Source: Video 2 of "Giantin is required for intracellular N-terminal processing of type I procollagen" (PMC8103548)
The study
The authors study giantin, a large coiled-coil protein of the Golgi apparatus, and how its loss affects production of type I collagen, using mutant zebrafish and cultured cells in which the giantin gene (GOLGB1) is knocked out.

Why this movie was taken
It is the giantin knockout half of a pair; the companion movie shows a wild-type cell. The cell is a live human hTERT-RPE1 cell stably expressing type I procollagen tagged with GFP (GFP-COL1A1, green). It also transiently expresses mCherry-sialyltransferase (magenta, labels the Golgi) and a hook that holds the tagged procollagen in the endoplasmic reticulum (RUSH assay). At time 0, biotin was added to free the procollagen from the hook, and ascorbic acid to promote its folding. Single panel, both colours overlaid; one confocal plane every 20 s; the clock at top left reads min:s, from 00:00 to 33:40. Scale bar 10 µm.

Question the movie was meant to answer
In a cell without giantin, where does the green procollagen signal go after release, when, and how does it relate to the magenta Golgi marker?

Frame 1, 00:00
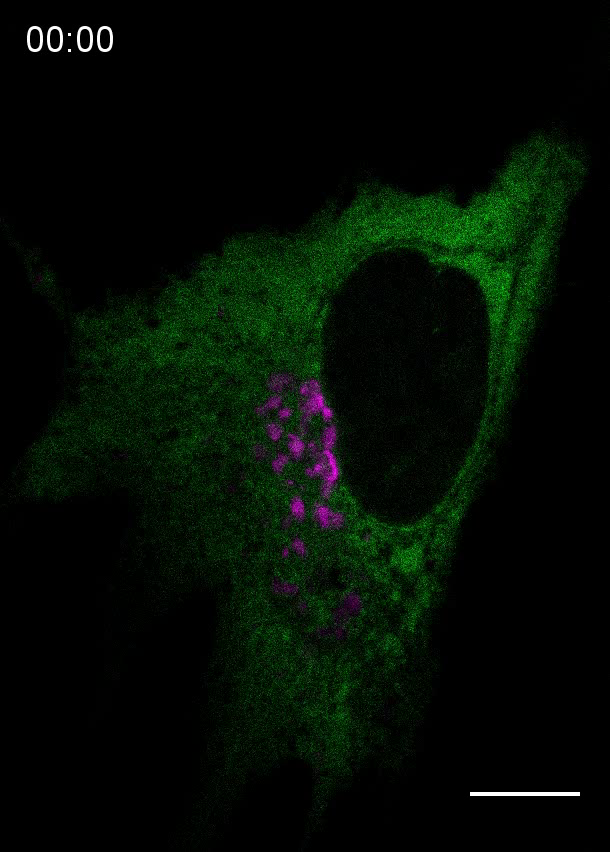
This RPE1 cell holds its tagged procollagen in the ER, just as biotin is added to release it. Type I procollagen is made in the ER, where prolyl hydroxylases, which need ascorbate, help its chains fold into a stable trimer, a stiff rod about 300 nm long. The rod is too long for a conventional 60–90 nm COPII vesicle, so how it leaves the ER is still debated. It then passes through the Golgi, where it is further modified and sorted, before carriers take it to the surface. Giantin, a long coiled-coil protein anchored at the rims of Golgi cisternae, is missing here, so the experiment asks whether procollagen still reaches and leaves the Golgi, and when.

GFP-COL1A1 fills the cytoplasm as a fine, continuous haze, strongest around the nucleus and absent from inside it, as expected for cargo spread through the ER; there are no obvious bright puncta to suggest early escape. Sialyltransferase, a late-Golgi enzyme, marks a cluster of separate elements along one side of the nucleus, and procollagen is weaker in them than in the ER around, so the Golgi starts empty of it. Some elements may join outside this single confocal plane. The wild-type companion also starts with a lobed cluster and isolated elements, and other giantin-knockout RPE1 cells have a normal number of Golgi elements (PMC5769581), so their separation need not come from giantin loss. Procollagen appearing in these elements would mark arrival at the Golgi.

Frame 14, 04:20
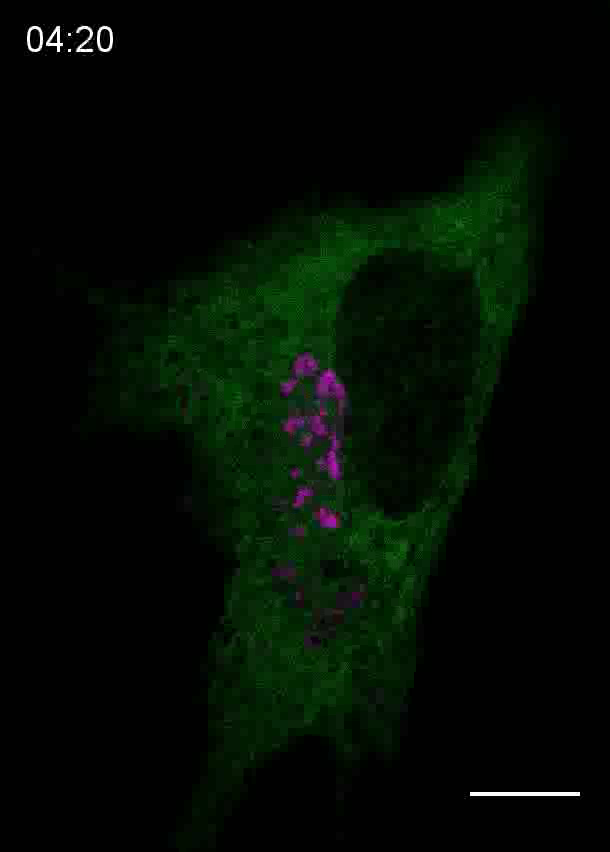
Procollagen is still spread through the ER more than four minutes after biotin was added, with no convincing exit yet. GFP-COL1A1 remains a continuous haze around the nucleus, no lasting bright puncta form, and the sialyltransferase elements stay poorer in procollagen than the ER around them. A lag is expected: biotin must enter the cell and displace the hook, and the freed chains probably still need ascorbate-dependent hydroxylation and folding before they can gather at ER exit sites. Small or brief carriers could be missed here.

The haze dims by about a third in the leading process, but holds or rises beside the Golgi and toward the rear. With no gain in the Golgi this patchy change is not evidence of export; the nuclear interior also looks less dark and its outline softens, so a focus shift is the likelier cause, with image compression contributing. Meanwhile, the cell gradually draws in its broad edge on the Golgi side by about 8 µm, for reasons the movie does not reveal. The Golgi elements shift slightly but stay clustered and mostly separate beside the nucleus, so release has not visibly reorganised them.

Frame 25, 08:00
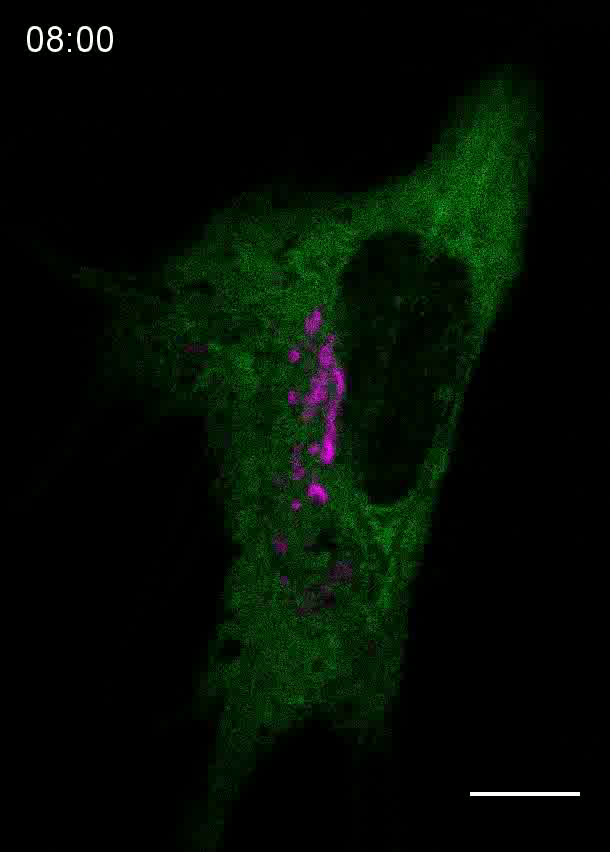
Eight minutes after biotin addition, procollagen is still mainly in the ER, with no convincing transfer to the Golgi. GFP-COL1A1 remains a reticular haze around the nucleus and out into the cell's extensions, and the sialyltransferase elements are not enriched in it. The haze is brighter and finer-grained than at 04:20, which argues against export as the cause of the earlier dimming; a change in focus or compression is more likely, so I would not read its mottling as ER exit sites. Released chains are probably still folding or awaiting packaging, though small carriers could be hidden in the haze.

The cell itself is moving: the process beyond the nucleus broadens and its tip advances a few micrometres, while the nucleus and Golgi shift the same way. Several Golgi elements now line up as a more continuous strip against the nucleus. They may be moving together, or linked parts may be entering the confocal plane; smaller elements remain separate.

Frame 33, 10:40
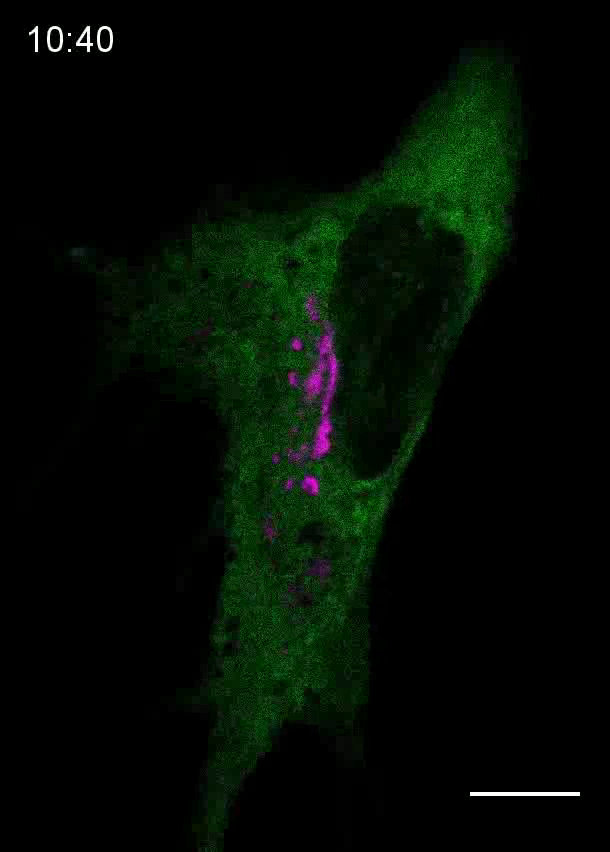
Procollagen is still held mostly in the ER at 10:40, with no visible wave of transfer to the Golgi. GFP-COL1A1 stays reticular and continuous, the sialyltransferase elements show no enrichment, and no lasting puncta appear. The brighter mesh beyond one end of the nucleus was already present at 08:00 and moves with the nucleus, so it is probably dense ER rather than cargo gathering for exit. Folding or packaging probably still limits export, though a small flow would be lost in the haze.

The cell keeps shifting toward its broad process: the tip advances one to two micrometres while the flank behind the nucleus draws in. The nucleus moves about two micrometres the same way, and the Golgi follows by less. The Golgi strip persists throughout, which favours physically linked membranes over chance alignment. Giantin loss therefore does not prevent an elongated, ribbon-like Golgi region here, although separate elements remain and a few fade, perhaps by leaving the confocal plane.

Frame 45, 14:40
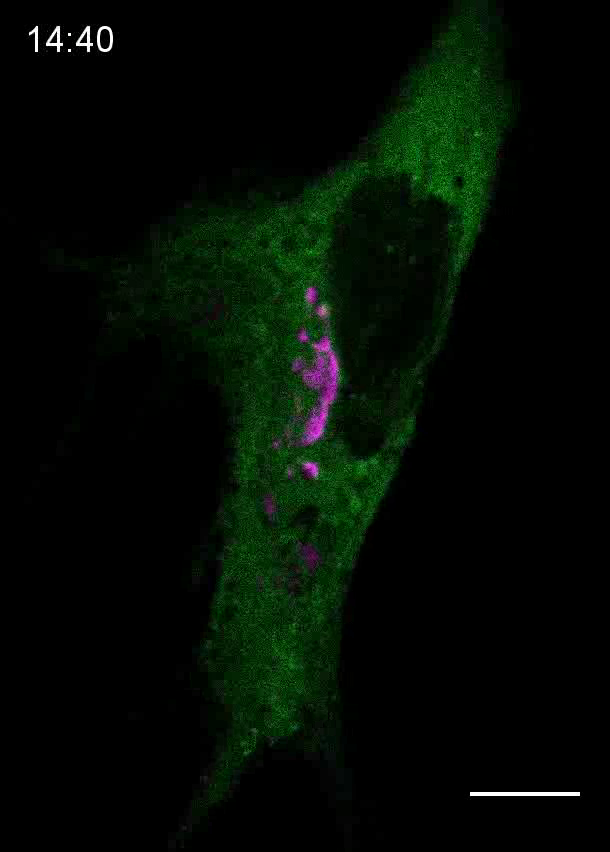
Procollagen now appears to be reaching the Golgi, the first convincing transfer since release. From about 13:20, GFP-COL1A1 builds up in a small sialyltransferase-positive element beside the nucleus, just beyond one end of the strip, and persists there. By 14:40, the main strip and a separate element beyond its other end also show overlap. The surrounding haze shows no matching rise, favouring cargo entry over ER lying across the Golgi. Giantin is therefore not essential for this step, and separate elements can receive cargo too.

Most procollagen remains in the ER, so the first molecules have probably folded and been packaged while others wait. No large carriers are seen crossing to the Golgi; transfer may be short-range, as proposed from other RPE1 work, or missed by the sampling. Small puncta near the trailing end could be exit sites or carriers.

Meanwhile, the cell's leading process advances at least four micrometres, with the nucleus following.

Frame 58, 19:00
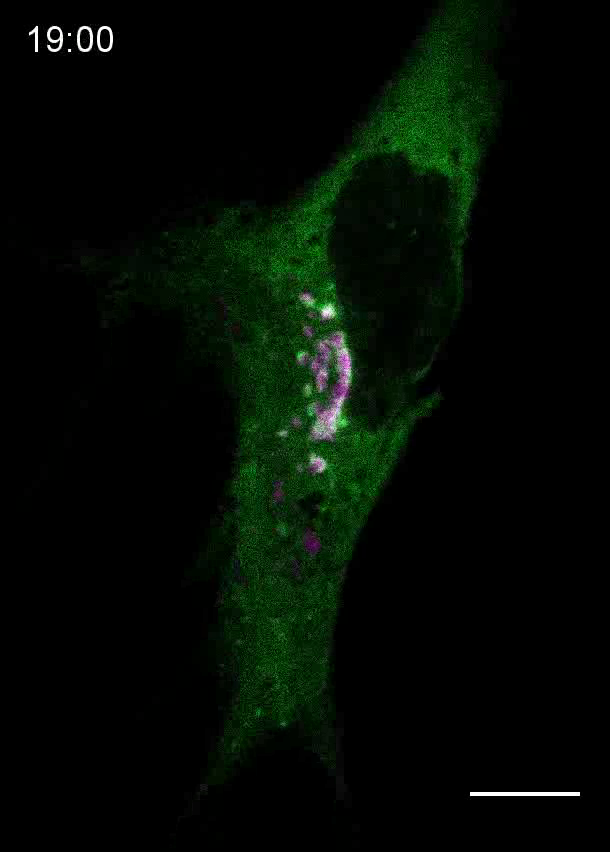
Procollagen is now arriving at the Golgi in bulk, which confirms the first entry seen at 14:40. GFP-COL1A1 climbs without a pause through the interval, and its mean level in the sialyltransferase-positive membranes doubles. It fills the small element beyond the strip's leading end and the rim of the strip facing the nucleus first, then the strip's opposite end and the separate element beyond it. By 19:00 the middle of the strip has filled less, so loading is uneven. The two dimmer sialyltransferase patches farther toward the trailing end gain nothing, and the rearmost is darker than the ER around it, so procollagen is excluded there.

Procollagen-rich puncta with little sialyltransferase also appear beside the strip and persist. These could be pre-Golgi compartments or early cisternae, since sialyltransferase marks later ones; post-Golgi carriers are also possible. Far from the Golgi, a few brighter puncta stand out of the haze in the leading process between about 15:20 and 18:00, and others near the rear; exit sites or carriers leaving the peripheral ER would fit, but none can be followed inward. The ER beside the Golgi does not dim, so the cargo delivered so far is small beside what the ER holds, or contraction concentrates the rest.

The gap between the strip's two limbs widens, making it look looped, perhaps because its membranes swell, separate or tilt. Meanwhile the trailing processes fade or retract, and the flank beside the nucleus narrows, leaving a small projection.

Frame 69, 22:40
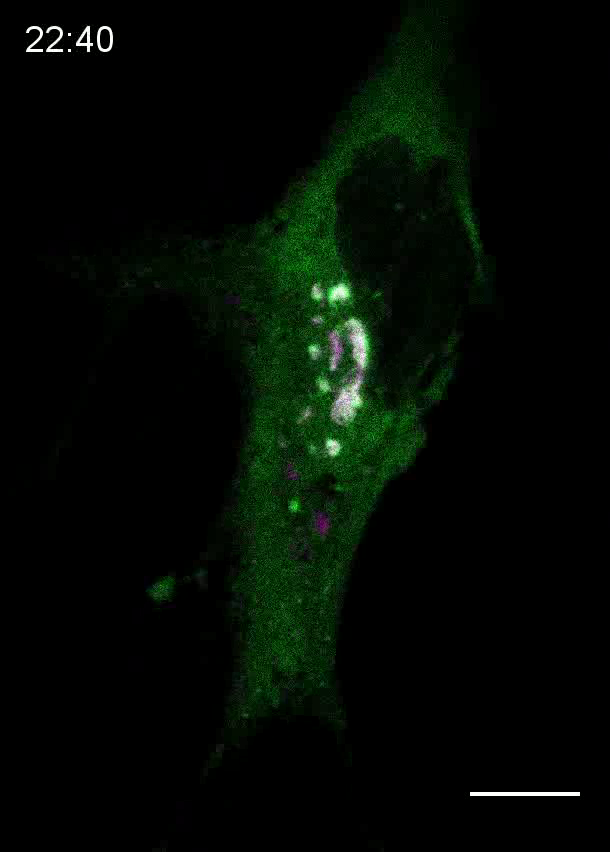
The Golgi is still filling with procollagen, and arrival appears to outpace departure. GFP-COL1A1 rises through the limb of the strip facing the nucleus, including much of the middle that lagged at 19:00, and the small elements beyond both ends become strongly loaded. Fragments apparently separate from the strip can therefore concentrate cargo without giantin. Loading remains uneven: the limb farther from the nucleus gains too, but less for its sialyltransferase, and the trailing sialyltransferase patches gain almost nothing. The limb may be later cisternae or less well supplied by nearby exit sites; the patches may not be Golgi stacks able to receive cargo.

Procollagen-rich puncta beside the strip mostly stay put, which fits pre-Golgi or early Golgi compartments better than departing carriers. One near the trailing patches brightens by 22:40, but its origin and direction are unclear. The ER haze keeps its brightness in the cell body while the Golgi fills, and fades only in the leading process, which also narrows and may be leaving the plane. ER loss is therefore not visible, probably because the store is large and the shrinking cell packs it more densely.

The flank near the nucleus replaces its small projection with a broader bulge, and a small GFP-containing protrusion appears off the opposite, trailing flank.

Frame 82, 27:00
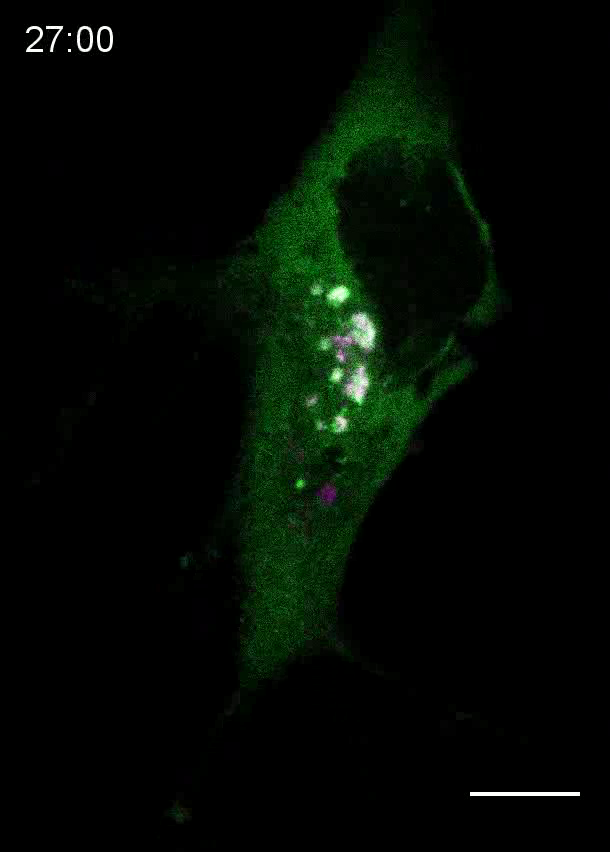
Procollagen has stopped building up in the Golgi but is not visibly emptying from it: the signal peaks at about 25:00 and then stays nearly level, so arrival and departure may be close to balance. Saturation in the brightest elements could hide a little further filling. GFP-COL1A1 stays strong in the nucleus-facing limb and the small elements beyond both ends, while the outer limb carries less cargo for its sialyltransferase. The trailing sialyltransferase patch stays darker than the ER around it.

The Golgi itself changes shape. From about 24:40 the looped strip shortens and its middle thins, leaving two loaded masses by 25:40 that persist. This could be separation, or a link tilting out of the plane, so I would not assign it to cargo load or giantin loss. Tiny procollagen puncta appear near the trailing mass, but without a traceable path they cannot be called secretory carriers.

The trailing end draws in several micrometres, with the rear Golgi elements shifting the same way. The flank protrusion noted at 22:40 shrinks to a speck, so it was probably a retraction remnant, while the bulge by the nucleus extends into a finger.

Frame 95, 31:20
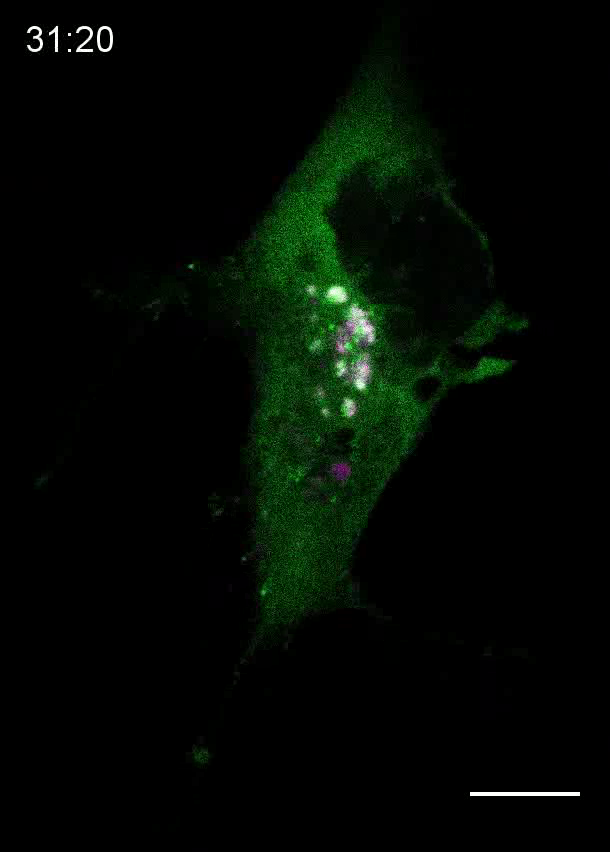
Procollagen is probably now leaving the Golgi faster than it enters. GFP-COL1A1 in the sialyltransferase-positive membranes falls slowly and steadily through the interval, by about 8%, while the small element at the leading end stays heavily loaded. Sialyltransferase dims too, so part of the loss is bleaching or movement out of the plane, but procollagen falls slightly more, and the nearby ER haze does not dim at all. The decline is modest, and export is an inference from it.

Bright procollagen puncta without obvious sialyltransferase now appear near the cell edge. From 29:00 one lies at the base of the side process; it steps outward by about 2.5 µm in 20 s and then pauses, and by 31:20 others lie along the trailing flank. Bursts of movement toward the edge fit post-Golgi carriers better than the stationary puncta beside the Golgi did. No punctum can be traced from the Golgi, so their origin and any fusion with the surface remain unproven, and endosomes are possible.

The two masses move closer together, and the trailing sialyltransferase patch remains unloaded. The cell now shortens from both ends: the rear retracts about 4 µm and the leading process fades and draws back by about as much, although thinning or focus may contribute there. Two procollagen-containing protrusions extend beside the nucleus, probably carrying ER with them.

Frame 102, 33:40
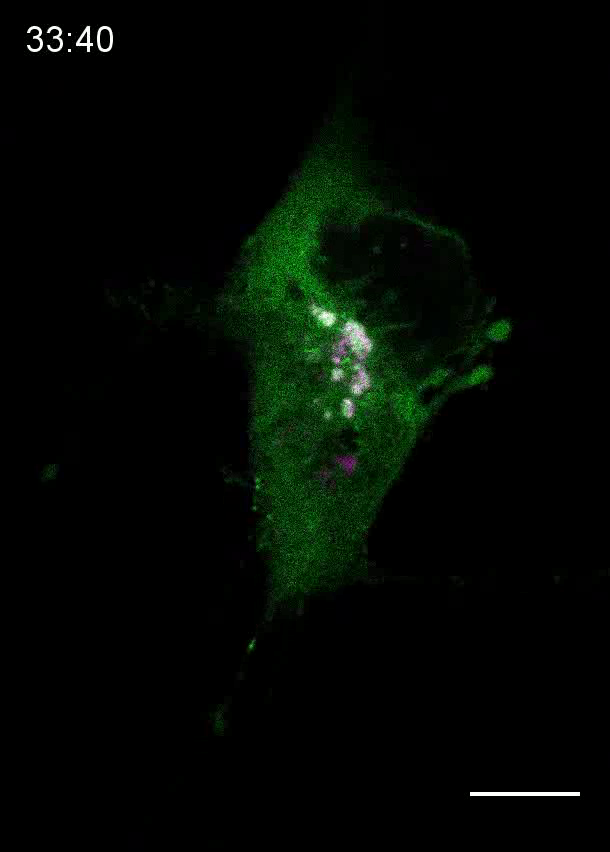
Procollagen continues to leave the Golgi region slowly but is still concentrated there at the end. GFP-COL1A1 in the sialyltransferase-positive membranes slips further and the loaded area shrinks, partly because the Golgi compacts or shifts out of the plane. Both main masses and the leading element, which elongates and closes up against its small neighbour, remain well above the ER. The trailing sialyltransferase patch never loads, and the ER still holds much cargo.

More procollagen puncta line the trailing flank. At 31:40 a bright one appears on the thin rear fibre, which held no such punctum 20 s earlier, just as one at the fibre's base disappears. If they are the same body, it moved about 7 µm along the fibre; it then stays and drifts back as the fibre shortens. Its sudden arrival fits a motile carrier better than a scrap of withdrawn edge. The wild-type companion shows a similar punctum appearing and lingering on a thin process at about 30 min. None is traced from the Golgi or seen to fuse, so secretion is not shown.

The cell keeps drawing in from both ends: the leading tip recedes about 6 µm more, though focus may contribute. The nucleus shifts rearward and flattens, and the side protrusions shorten and round up.

Without giantin, then, procollagen enters the Golgi from about 13 minutes. In the wild-type companion the Golgi outshines the ER about six minutes sooner (07:50 against 14:00) and peaks about six minutes sooner, but it fills over a similar time and also never empties. One cell of each cannot show that giantin loss causes the longer lag.

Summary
Procollagen folds in the ER, then moves to the Golgi for modification and sorting before secretion. Here the RUSH hook synchronises that journey in a cell lacking giantin. From 00:00 to about 13:00, GFP-COL1A1 stays in the ER as a continuous haze, and sialyltransferase-positive Golgi is poorer in it than the ER around; unhooking, ascorbate-dependent folding and packaging probably account for this lag. Procollagen first concentrates in one small Golgi element at about 13:20, reaches the main strip by 14:40, and climbs steadily to a peak at about 25:00. Golgi cargo then declines slowly but remains concentrated at 33:40. The ER haze near the Golgi never visibly dims, so much procollagen is still in the ER.

The Golgi, separate elements at first, forms a strip by 08:00 whose two limbs spread into a loop by 19:00 and that appears as two main masses from 25:40. Single-plane imaging cannot show whether these are truly separate. The cell meanwhile loses its broad side, advances its leading process, then draws in from both ends.

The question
Partly answered. Without giantin, procollagen goes from the ER to the Golgi: overlap with sialyltransferase is absent at 00:00 and 08:00, begins at about 13:20–14:40, is clear at 19:00, and is strong at 27:00 and 33:40. Giantin is therefore not essential for Golgi entry in this cell. Overlap is incomplete, since some procollagen puncta lack sialyltransferase and one trailing Golgi-marker patch never loads.

The wild-type companion follows the same route. Its Golgi outshines the ER at about 07:50, against 14:00 here, and peaks at about 19:00, against 25:00. The knockout cell thus waits about six minutes longer, but once started both fill over about 11 minutes and then decline without emptying. With one cell of each, the longer lag could be cell-to-cell variation.

Exit is likely but not proven. Golgi cargo falls from about 26:00, slightly more than its marker does, and from 29:00 bright puncta move near the cell edge; none is traced from the Golgi, and no fusion is seen.

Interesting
1. Golgi elements load unequally. Small elements beyond the strip fill strongly, the limb farther from the nucleus fills less, and the trailing sialyltransferase patch stays darker than the ER to 33:40. That patch may be an endosome or lysosome holding the marker, or a stack without nearby exit sites. The difference is clear; the cause is unknown. Test with GM130, Sec31 and LAMP1 labelling, in three dimensions.

2. Procollagen-rich, sialyltransferase-poor bodies persist beside the Golgi from about 19:00. The wild-type companion has similar ones beside its nucleus, so they are probably not caused by giantin loss. They may be intermediate compartments or cisternae lacking late enzymes. I am moderately sure they are not departing carriers, since most stay put. Test with ERGIC-53 and GM130 labelling, and faster volume imaging.

3. Late peripheral puncta move in steps: one goes about 2.5 µm outward in 20 s in the side process, and another arrives on the empty rear fibre between 31:20 and 31:40. A similar one appears on a wild-type process at about 30:00. Motile carriers fit best, but endosomes are possible. Test with a post-Golgi marker such as Rab6, and faster imaging at the cell surface.

